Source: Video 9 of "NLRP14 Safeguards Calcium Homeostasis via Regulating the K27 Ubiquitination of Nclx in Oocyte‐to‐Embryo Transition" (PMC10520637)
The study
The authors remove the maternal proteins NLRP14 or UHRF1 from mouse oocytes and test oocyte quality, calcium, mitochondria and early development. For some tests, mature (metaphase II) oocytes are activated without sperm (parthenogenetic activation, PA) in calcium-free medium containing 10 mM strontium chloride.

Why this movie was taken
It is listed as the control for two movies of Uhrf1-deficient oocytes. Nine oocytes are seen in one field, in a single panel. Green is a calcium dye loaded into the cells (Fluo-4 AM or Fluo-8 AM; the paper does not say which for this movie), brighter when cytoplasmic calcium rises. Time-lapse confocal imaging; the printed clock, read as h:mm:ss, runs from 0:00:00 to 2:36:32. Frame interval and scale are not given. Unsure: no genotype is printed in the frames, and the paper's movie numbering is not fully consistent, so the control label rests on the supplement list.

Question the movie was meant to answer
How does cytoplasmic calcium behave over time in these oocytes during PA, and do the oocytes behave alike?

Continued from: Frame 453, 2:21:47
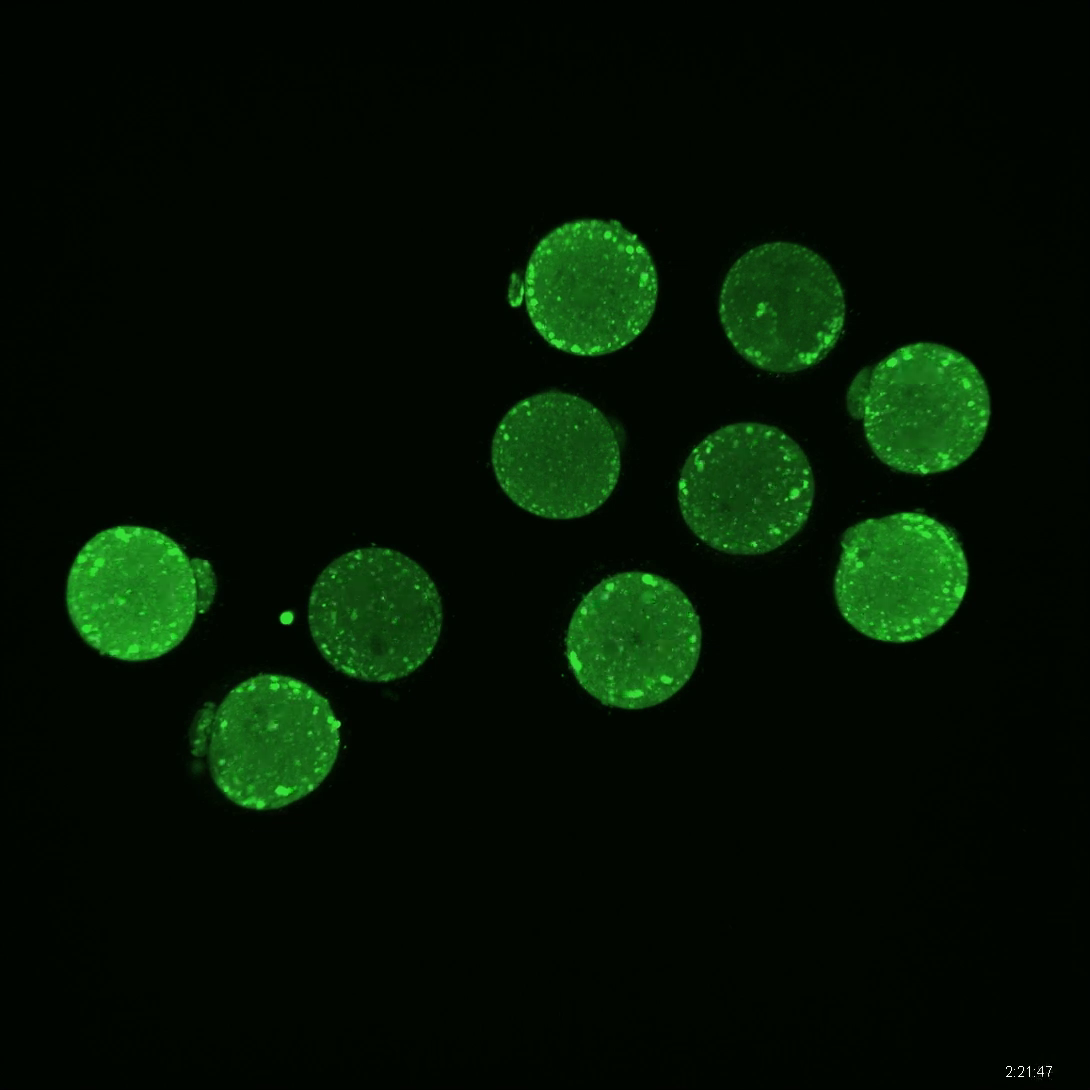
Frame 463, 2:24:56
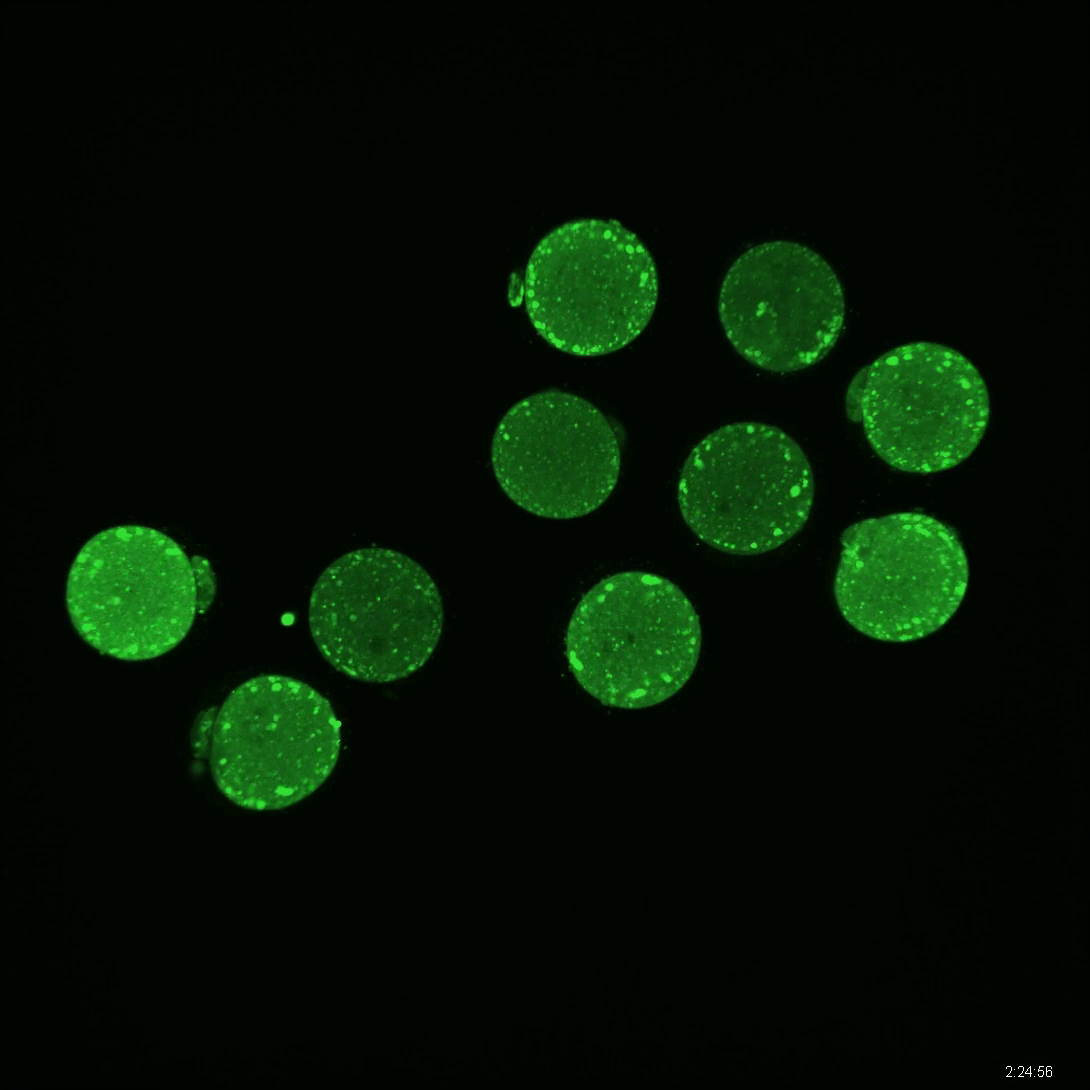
The upper outer-edge oocyte discharges its stores again, alone: its cytoplasm goes from rest to saturation by 2:22:25, stays saturated to 2:23:59, begins fading by 2:24:18 and is near rest by 2:24:56. Release still lasts about two and a half minutes, but this onset comes 25 minutes after its last one, against 15, 18 and 21 in the three pauses before, so its pace keeps slowing. Slower ER refilling or falling IP3R1 sensitivity could lengthen the pause, while release and clearance, once started, keep their usual course.

Its lobe also reaches saturation over much of its area, then dims a little ahead of the oocyte, which still looks almost flat. Saturation may hide an earlier decline in the oocyte; faster clearance in the lobe is also possible. The strong shared rise fits a remaining bridge or releasable stores within the lobe. The granule streaks facing the lobe have gone, which weakens the idea of stable cytoskeletal tracks and favours brief movement. The other oocytes do not fire.

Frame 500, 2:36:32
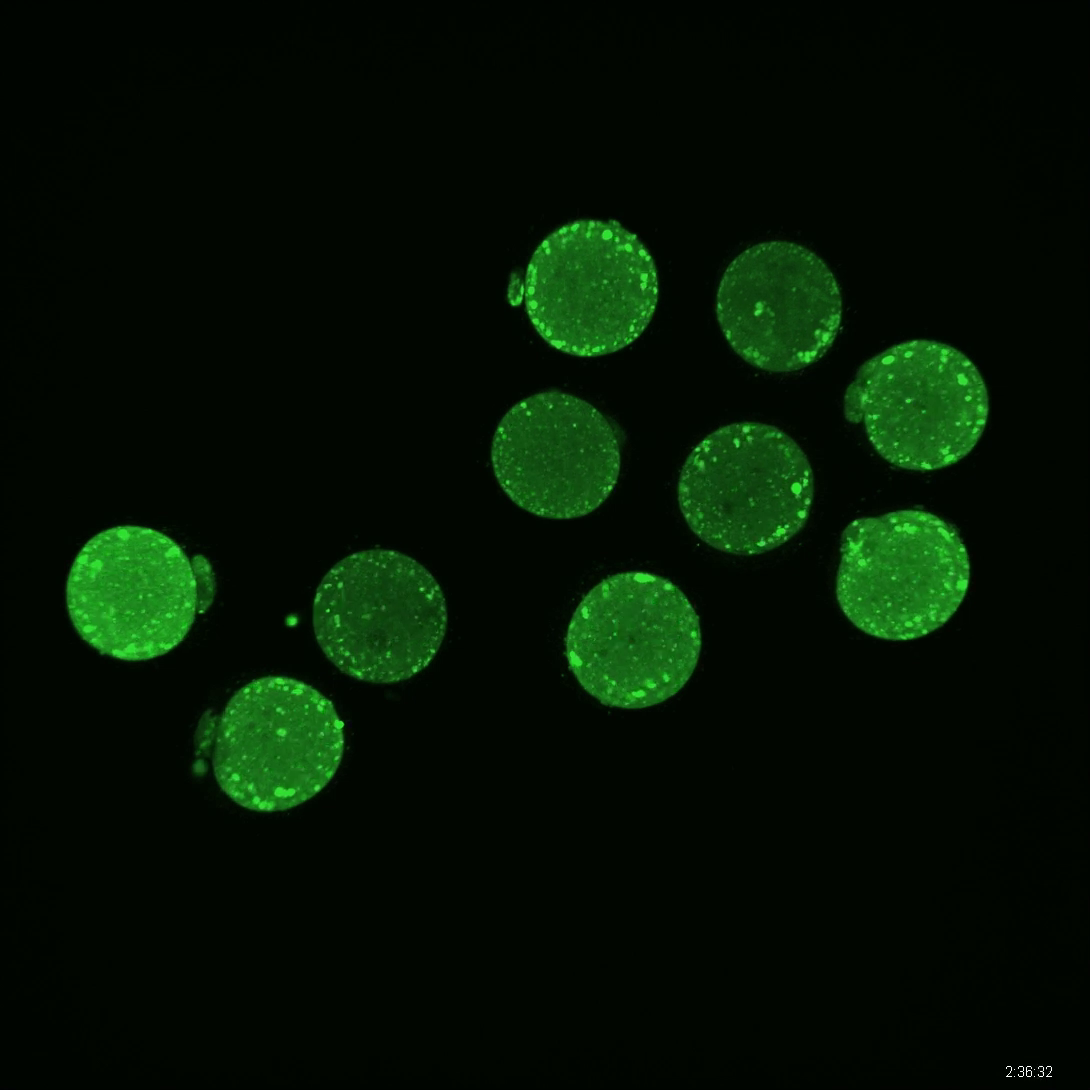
The oocytes end the recording with calcium quiet: none shows a transient in these final twelve minutes. The upper outer-edge cell is only about 14 minutes past its last onset, within its usual pause. Its outer-edge neighbour has now gone about 39 minutes, the uppermost oocyte 82 and the one below it 108, so slow store refilling, waning strontium entry or less sensitive IP3R1 probably holds each below threshold. Earlier revivals mean that permanent cessation is unproven.

The leftmost and lower outer-edge cells still rest higher than the others, but the leftmost did so from the start, so only the second needs a change in calcium, strontium or dye to explain it. The upper outer-edge cell's lobe looks narrower at its base, favouring second polar body separation, though the cell has turned slightly. No pronucleus is clear.

Overall, nine of ten oocytes oscillated, with 48 transients between them, each cell at its own pace, and with pauses lengthening; the patchy one never fired.

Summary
Strontium takes the place of sperm here. It probably sensitises IP3R1 until the ER discharges, and pumps then clear the cytoplasm and refill the stores. The oocytes start at rest (0:00:00), drift upward, then fire first transients one by one, from about 0:11 to 0:30. Most rise steeply across the whole cell, several within 19 seconds. First transients last about 4 to 14 minutes; later ones shorten from three to five minutes toward two to three. Firing is densest from 0:30 to 1:00, with 22 of 48 onsets, mostly 8 to 18 minutes apart in each cell. It then thins, with no new onset from 1:25:38 to 1:36:17 or from then to 1:48:51, a partial revival to 2:05, one more transient at 2:22 and quiet to 2:36:32. From about 1:09 lobes form on the lowest, both outer-edge and the leftmost oocytes, probably second polar bodies, as expected if calcium has triggered EMI2 and cyclin B loss. Bright bodies on the lower-middle and leftmost cells lose their signal in one step, perhaps first polar bodies lysing or leaving focus. No pronucleus is clear. Waning strontium entry, slower refilling or less sensitive IP3R1 could explain the slowing.

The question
Calcium oscillates, but the oocytes do not behave alike. I count ten, not nine; nine fire three to nine times and the patchy one never does. At 0:32:37 bright, fading and resting cells lie side by side, and onsets seldom agree between cells, so timing looks cell-autonomous. The upper outer-edge oocyte shows nine transients and the uppermost seven; the one below the uppermost shows three, all before 0:53. The leftmost rests brightest throughout, but by nearly the same factor as in the first frame, so this is probably dye loading rather than failed recovery. The movie answers clearly on repetition, variability and frequency at 19-second resolution, but only partly on amplitude: late peaks saturate, and strontium may bind the dye. Control status, and any effect of UHRF1, cannot be judged here. In the companion movie listed as Uhrf1-deficient (Video 10), all ten oocytes fire, most 11 to 13 times, so silence and long pauses are not peculiar to the loss of UHRF1.

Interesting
1. The number of transients does not clearly predict who makes a lobe. The uppermost fires seven times without a visible one, whereas the leftmost with four bears a clear lobe and the oocyte below the uppermost, with three, gains a faint one by 1:54. A few early transients may suffice; in other work strontium-treated mouse eggs that oscillated formed second polar bodies [PMC7846092]. Confidence is low: few cells, and one focal plane can hide a lobe. Test: image chromatin and calcium together in three dimensions, varying strontium pulse number.

2. Late transient length seems independent of the preceding pause: after 1:00, pauses run from 11 to 54 minutes, yet releases last only about two to three, with no clear correlation. Pauses may reflect refilling or receptor sensitivity, and length channel closure and pumping. Confidence is moderate. Test: measure ER calcium with a luminal sensor, and slow SERCA mildly.

3. Resting signal rises four- to ninefold over the movie, about sixfold even in the silent oocyte, and granules and peaks brighten too, so spiking is not required. Strontium loading, a calcium leak, continuing dye release from its AM form or dye moving into vesicles could explain this. I am confident of the rise, not its cause. Test: ratiometric dye, strontium-free controls and organelle markers.

